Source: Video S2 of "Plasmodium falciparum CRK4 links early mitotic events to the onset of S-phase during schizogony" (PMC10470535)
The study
The authors examine what the kinase PfCRK4 does in the nuclear cycle of the malaria parasite while it multiplies inside human red blood cells, using proteomics, conditional depletion of the kinase and live imaging.

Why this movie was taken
It is the restored-kinase condition, paired with a movie of parasites kept depleted. The PfCRK4::HA::DD line has functional kinase only when the small molecule Shield-1 is present. Parasites were kept without Shield-1 until about 36 h after invasion; it was then added back (250 nM) together with the live dyes, which were applied from 2 h before imaging. Microtubules are labelled with SPY555-tubulin (magenta), DNA with 5-SiR-Hoechst (blue). Left panel: both fluorescence channels, average-intensity z-projection. Right panel: single-slice transmission image with the magenta signal overlaid. Airyscan confocal at 37°C, one stack every 15 min, printed clock 0 to 225 min. Brightness and contrast were adjusted for display. Scale bar 5 µm.

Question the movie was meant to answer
What happens, if anything, to the microtubule and DNA signals over about 4 h once the kinase is restored?

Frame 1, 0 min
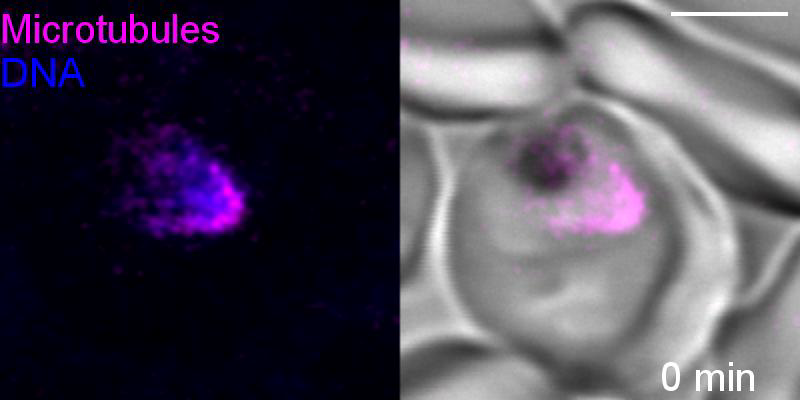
A *Plasmodium falciparum* parasite at about 36 h is growing inside a human red blood cell, feeding on haemoglobin and storing the waste haem as haemozoin, the dark deposit in the transmission image. At this age such parasites normally enter schizogony: nuclei replicate their DNA and divide repeatedly, out of step with one another, inside one shared cytoplasm, and cytokinesis comes only at the end. Mitosis is closed, so spindle microtubules form inside an intact nuclear envelope, nucleated from centriolar plaques embedded in it. Known early arrays include the hemispindle, which fans out from one plaque, and the compact bipolar spindle.

The experiment asks whether nuclei held without PfCRK4 can resume this cycle. Shield-1 stabilises the kinase and went in with the dyes, so recovery may have begun up to about 2 h before clock 0.

For now the parasite appears to be at or near its block. Hoechst shows one DNA mass, with no separate daughter nuclei. Tubulin signal is spread widely, strongest along the side of the DNA facing away from the haemozoin and fading into weak speckle, with no compact spindle. That probably reflects an extended hemispindle-like array around an undivided nucleus, though the projection cannot resolve individual microtubules or show whether the DNA has begun replicating.

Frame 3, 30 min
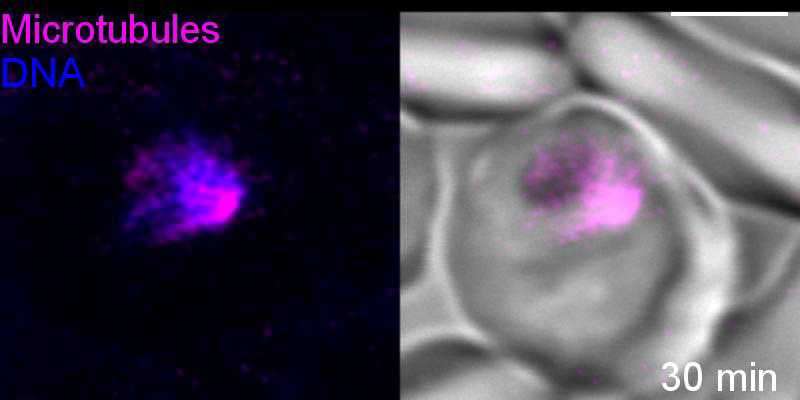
The parasite is reshaping its hemispindle-like array without leaving the undivided state. The tubulin band that lined the DNA on the side away from the haemozoin had drawn into one bright focus by 15 min, with a streak running from it across the nucleus toward the haemozoin. By 30 min the focus remains, but the streak has given way to a looser fan with a few short prongs over the DNA, so the focus is the more lasting change.

The focus probably lies at a centriolar plaque, with long microtubules growing and shrinking from it. This need not mean the kinase is back at work: in the paper's movie of a parasite kept depleted, a single polar focus with changing extensions is also present and keeps reshaping between frames. Such movement therefore fits a nucleus still at its block as well as one starting to recover.

Hoechst signal looks somewhat stronger but still marks one mass. Continuing dye uptake could explain this as well as DNA synthesis, so replication is not established, and no nuclear division has occurred.

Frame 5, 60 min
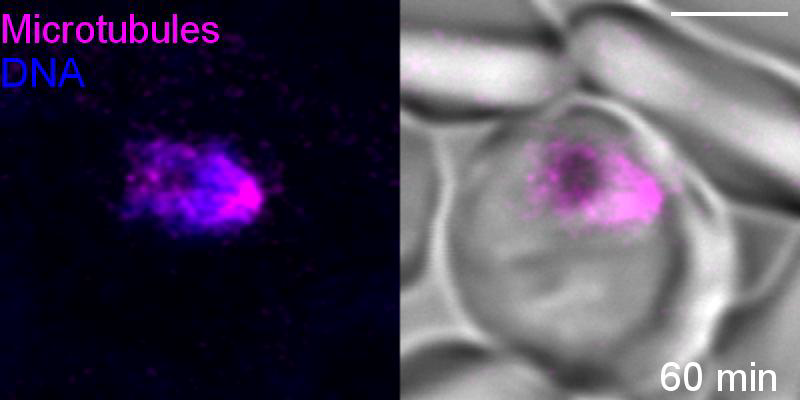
The parasite is keeping its microtubules organised at one pole of a nucleus that still has not divided. The tubulin focus tightens at 45 min and by 60 min is a wedge opening onto the DNA, always on the side away from the haemozoin. Its persistence since 15 min makes a chance end-on view of a turning array less likely. A monopolar, hemispindle-like array anchored at a centriolar plaque is the simplest reading, although two plaques lying close together would look the same here. No second focus has separated, so there is no evidence yet of a bipolar spindle.

The focus and haemozoin have both shifted slightly toward the same edge of the host cell, probably as nucleus and food vacuole move together. Weak signal in both channels surrounds the pigment, with a dimmer centre over it; this may be the nucleus curving around the vacuole or pigment-associated background, so not all of it need be DNA or microtubules. The stretched outline at 45 min does not last and is not division. Replication remains unproven.

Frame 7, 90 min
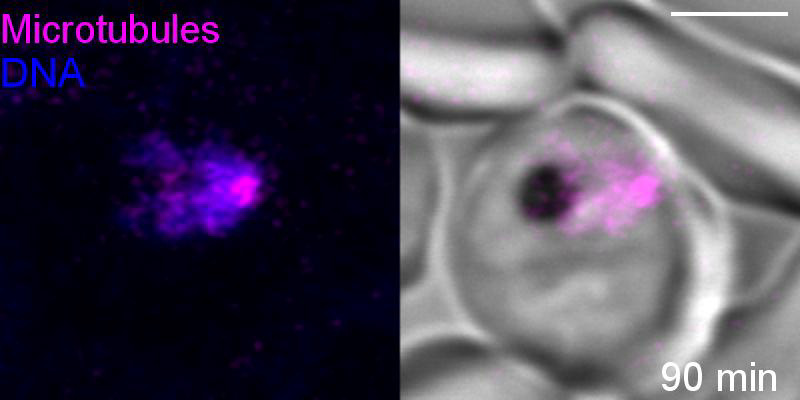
The parasite's polar array shrinks without yet building anything denser. The wedge seen at 60 min contracts to a compact focus about 1 µm across by 75 min, covering less than half its earlier area, but a thin tubulin streak more than 3 µm long still runs from it across the nucleus. At 90 min the streak is gone and the focus is slightly broader, irregular and no brighter, with faint tubulin reaching toward the haemozoin. Long microtubules have probably shortened back toward the centriolar plaque. In unperturbed parasites the hemispindle collapses before the mitotic spindle forms (PMC10180636), and this could be that step. It could also be one more turn of hemispindle growth and shrinkage, since foci of this size are present in the paper's depleted parasite too. Two poles are not resolved.

Hoechst still marks one connected, uneven mass. Its lobes beside the pigment are not separated daughter nuclei, and replication remains unproven.

The haemozoin has moved away from the focus and come into sharper focus, and most faint tubulin signal now lies on its nuclear side. Some of the earlier overlap may therefore have been nucleus lying above or below the pigment.

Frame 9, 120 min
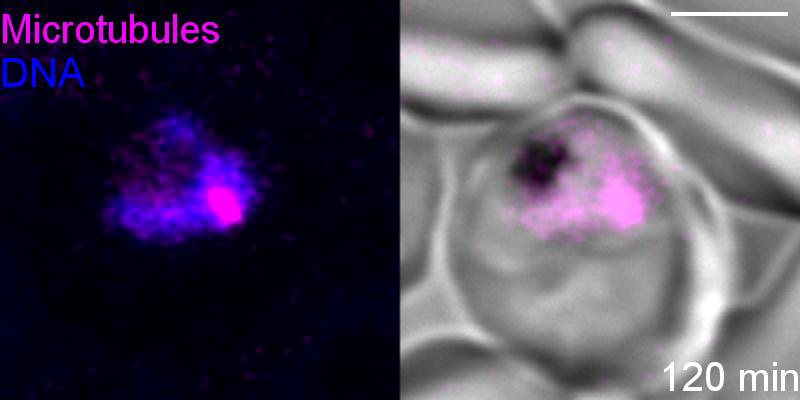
The parasite is now packing much more tubulin into the focus at its nuclear pole, as expected if a compact mitotic spindle is assembling. The focus stays small at 105 min; most of the gain comes by 120 min, when it is a dense, slightly elongated body nearly 2 µm long. Diffuse tubulin signal has risen too, so dye uptake or a better focal position may contribute, but the focus stands out more strongly from its surroundings. Growth at the pole now makes simple loss of a hemispindle less likely, although two spindle poles are still unresolved.

Hoechst signal is stronger, brightest beside the focus, and remains connected through two arms bordering the haemozoin. The nucleus therefore probably curves around the food vacuole, a shape that could be mistaken for division. Higher DNA content would fit replication resuming with kinase activity, but brightness alone cannot show it. The haemozoin and focus have moved in opposite directions, suggesting that nucleus and vacuole are turning together.

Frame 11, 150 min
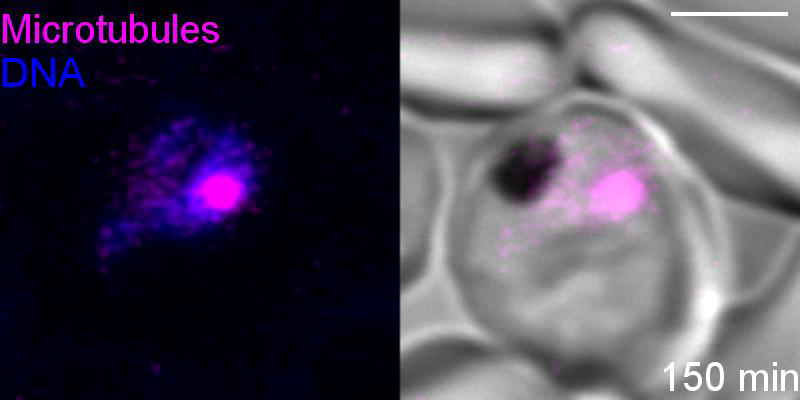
The parasite is holding its tubulin in one dense body at the nuclear pole while the surrounding signal thins. The focus rounds up by 135 min and is slightly larger at 150 min, nearly 2 µm across, although diffuse tubulin has faded, most clearly in the transmission overlay. That contrast makes dye uptake a poor explanation and favours real concentration of tubulin, probably into a compact mitotic spindle. Its rounder outline could reflect thickening or a spindle turned partly end-on; two poles remain unresolved, and it has not elongated as an anaphase spindle would.

Hoechst remains strongest around the focus, while its arms beside the food vacuole dim and become patchy. A small DNA-positive patch looks detached at 135 min but is not distinct by 150 min and carries only weak tubulin, so it is more likely the end of a nuclear arm than a daughter nucleus. Total Hoechst signal falls slightly by 150 min, but background outside the parasite falls as much, so the gain made by 120 min is largely kept. That leaves replication possible. In the paper's reporter movie, the replication marker fills the nucleus while tubulin sits in just such a compact polar focus, but no replication marker is present here.

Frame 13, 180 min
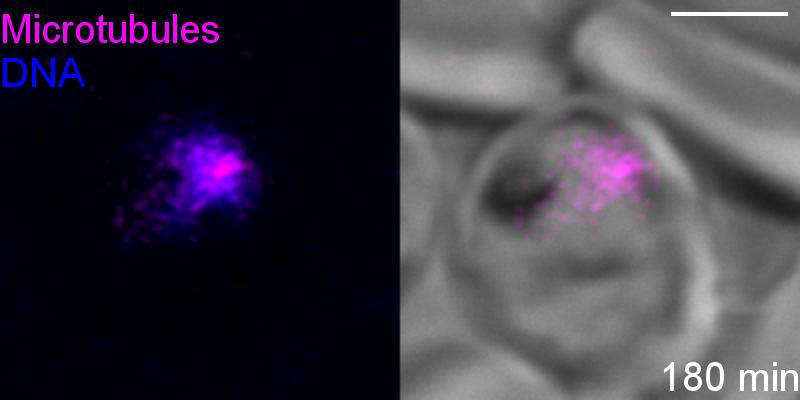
The parasite appears to loosen its dense tubulin body late in this interval, which would fit a compact spindle being remodelled. At 165 min the body is still bright, though about a third smaller in area. By 180 min a much weaker focus remains at the same nuclear pole, with tubulin spreading 2 to 3 µm across the DNA toward the food vacuole. In unperturbed parasites the compact spindle ends by elongating as its centriolar plaques move apart (PMC8473725), so this could be the start of anaphase, or the array could be reverting to a hemispindle-like fan. Neither is established, because no second pole has separated. The host cell and haemozoin are also clearly blurrier and the whole image dimmer at 180 min, so focal drift may account for part of the lost brightness and the spread.

Hoechst signal traces the nucleus curving around the vacuole at 165 min, then lies mostly in one compact mass around the focus as its arms fade. The same dimming affects background Hoechst, so the arms may have dropped out of view rather than drawn in. Daughter nuclei are not resolved and replication remains unproven.

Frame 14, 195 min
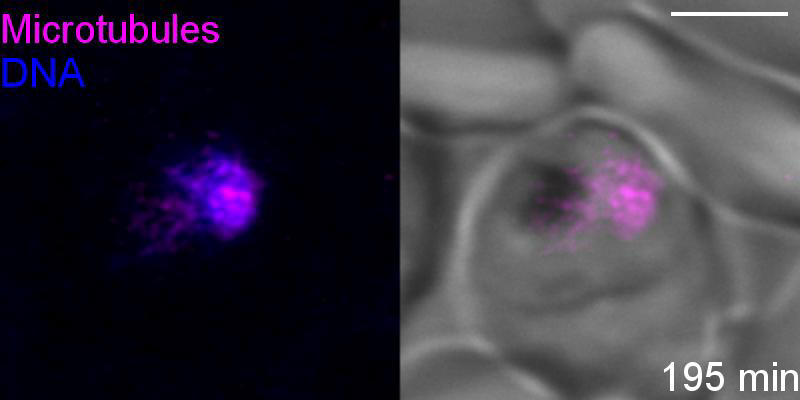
The parasite's tubulin body remains loosened. Tubulin lies in a patch about 2.5 µm long and under 2 µm wide at the same nuclear pole, with a few small bright spots in place of one dominant focus. Two of these spots, under 1 µm apart, could be separating spindle poles, but they are hardly distinct from the surrounding texture. A spindle elongating into anaphase and an array falling back to a hemispindle both remain possible.

Focal drift still has to be kept in mind. The haemozoin is at its palest and most blurred here and the transmission image at its dimmest, so part of the lost brightness may come from focus. The break-up into separate spots is harder to explain that way, because blur would smooth the array rather than divide it.

Hoechst marks a compact, rounded mass under this patch, still joined to a weaker lobe beside it. The signal is low, but so is the background outside the parasite, so no loss of DNA is implied. The chromatin could be partitioning unevenly or simply changing shape; no daughter nucleus has separated.

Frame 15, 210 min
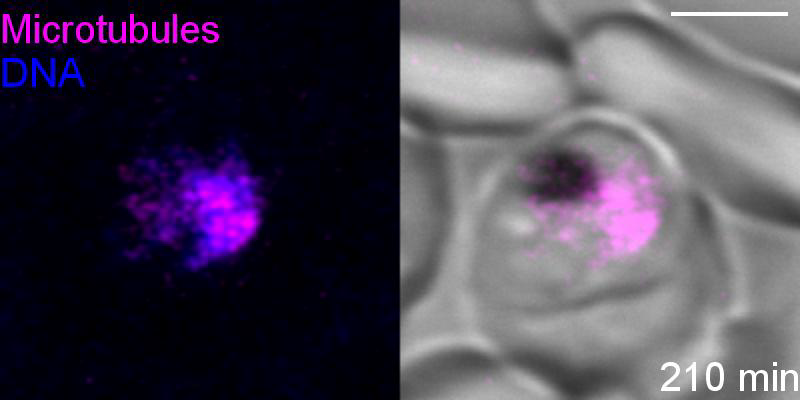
The parasite is spreading its microtubules over more of the nucleus rather than repacking them into one body. Tubulin now covers most of the main DNA mass, roughly 3.5 µm by 2 µm, in several bright patches. The strongest fall into two loose groups about 1.3 µm apart, one at the outer nuclear edge and one nearer the food vacuole, farther apart than the pair of spots at 195 min. Image brightness has recovered and the haemozoin is sharper, yet the dense body has not returned, so its loss is real and not a matter of focus.

This would suit a spindle elongating into anaphase. In the paper's reporter movie, a compact body likewise loosens into a patchy band across the nucleus, and the band lengthens over about an hour as its ends move apart. Here weaker tubulin still bridges the groups and each is itself broken up, so a single hemispindle-like fan remains possible.

Hoechst still marks one connected mass beneath both groups, with no gap between them. If the microtubule poles are separating, the chromatin has not visibly followed, and nuclear division is still not shown.

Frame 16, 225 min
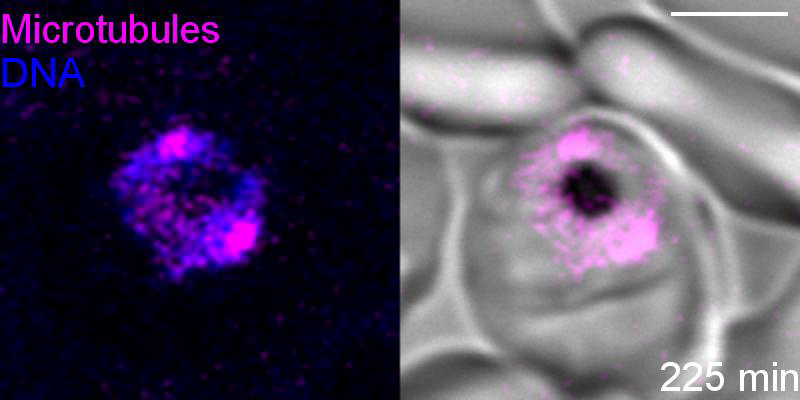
The parasite now has two microtubule poles, the strongest sign so far that its nucleus has resumed mitosis and is dividing. The patchy array has resolved into two compact tubulin foci nearly 5 µm apart on opposite sides of the haemozoin, the one at the new site smaller. Hoechst accompanies both, including a concentration where there was little at 210 min. Background is brighter too, but Hoechst at the new site has risen more, so chromatin has probably been partitioned. The single hemispindle fan left open at 210 min is now unlikely.

The patchy spread of 180 to 210 min was therefore probably the elongating anaphase spindle, with each daughter now forming its own array, as in the paper's reporter movie. The final separation of the poles fell between frames, and a turning nucleus could have revealed poles previously overlapping in the projection. Hoechst still links the masses around the food vacuole at roughly half its peak level, so full separation is unproven.

Division normally follows replication, though this movie never measured it. The paper's depleted parasite kept one main tubulin body on one DNA mass for 570 min. Recovery through restored PfCRK4 is the likely reading, but one cell of each kind cannot prove it.

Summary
*Plasmodium falciparum* multiplies by schizogony: nuclei replicate and divide inside one shared cytoplasm, with spindles built within an intact nuclear envelope from centriolar plaques. This parasite, about 36 h old and newly resupplied with PfCRK4, began with one DNA mass and a broad tubulin array, probably a hemispindle. From 15 to 60 min the array kept reshaping around one nuclear pole, as it also does in a parasite kept depleted. It contracted to a small focus at 75 to 105 min. By 120 min this became a dense body, nearly 2 µm across at 150 min, probably a mitotic spindle, although its poles were never resolved. By 180 min the body had loosened, and at 195 to 210 min patchy tubulin spread up to 3.5 µm over DNA that was still connected, probably as the spindle elongated. At 225 min two foci lay nearly 5 µm apart on opposite sides of the haemozoin, each with DNA. This most likely reflects chromosome segregation, with the daughter nuclei not yet clearly separate. For much of the movie the nucleus seemed to curve around the food vacuole.

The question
The movie answers partly. After restoration, microtubules went from a changing hemispindle-like array (0 to 60 min), through collapse to a small focus (75 to 105 min) and a dense body (120 to 165 min), to a loosened array (180 to 210 min) and two DNA-associated foci (225 min). This is the order known for a first nuclear division in unperturbed parasites (PMC8473725). DNA went from one mass to two main concentrations still joined, so division is likely but rests mainly on the last frame. Replication was not demonstrated. Relative to background, Hoechst rose by about half between 90 and 120 min and stayed up, which would fit replication, but Hoechst brightness also climbs in the depleted parasite without division. Other work places the PfCRK4 arrest just before DNA replication and finds it reversible (PMC9980825). In the paper's depleted movie one main tubulin body stayed on one undivided DNA mass for 570 min. The contrast supports PfCRK4 allowing progress into mitosis, but it compares one parasite with one, and recovery may have started before clock 0.

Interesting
1. The depleted parasite also builds a large tubulin body, passing 2 µm² after about 5 h and reaching nearly 6 µm² by 570 min, but it never splits. Tubulin may accumulate at the pole without the kinase, while turning that tubulin into a dividing spindle needs it, perhaps because replicated chromosomes are required. Confidence in the contrast is moderate, in the cause low. Centrin, kinetochore and PCNA markers in depleted and restored parasites would test this.

2. The dense body lasted about an hour, or up to 105 min if the small focus from 75 min is included. Timed from that focus, it is close to the 104 and 127 min reported for the first mitotic spindle in control parasites (PMC10180636). Restored nuclei may therefore run mitosis at a near-normal pace. In the paper's reporter movie the replication marker is high while the focus is compact and falls before it loosens, so replication here may have occupied the same phase. Confidence is moderate in the match, low in the timing of replication. The reporter in the restored line would settle it.

3. DNA and tubulin encircled the haemozoin at 225 min, with foci of unequal size on opposite sides. The food vacuole may constrain the path of division, and the plaques may differ in maturity. Confidence is low, because depth and projection could mislead. Nuclear-envelope and vacuole-membrane markers, with focus intensities followed in many cells, would test both ideas.

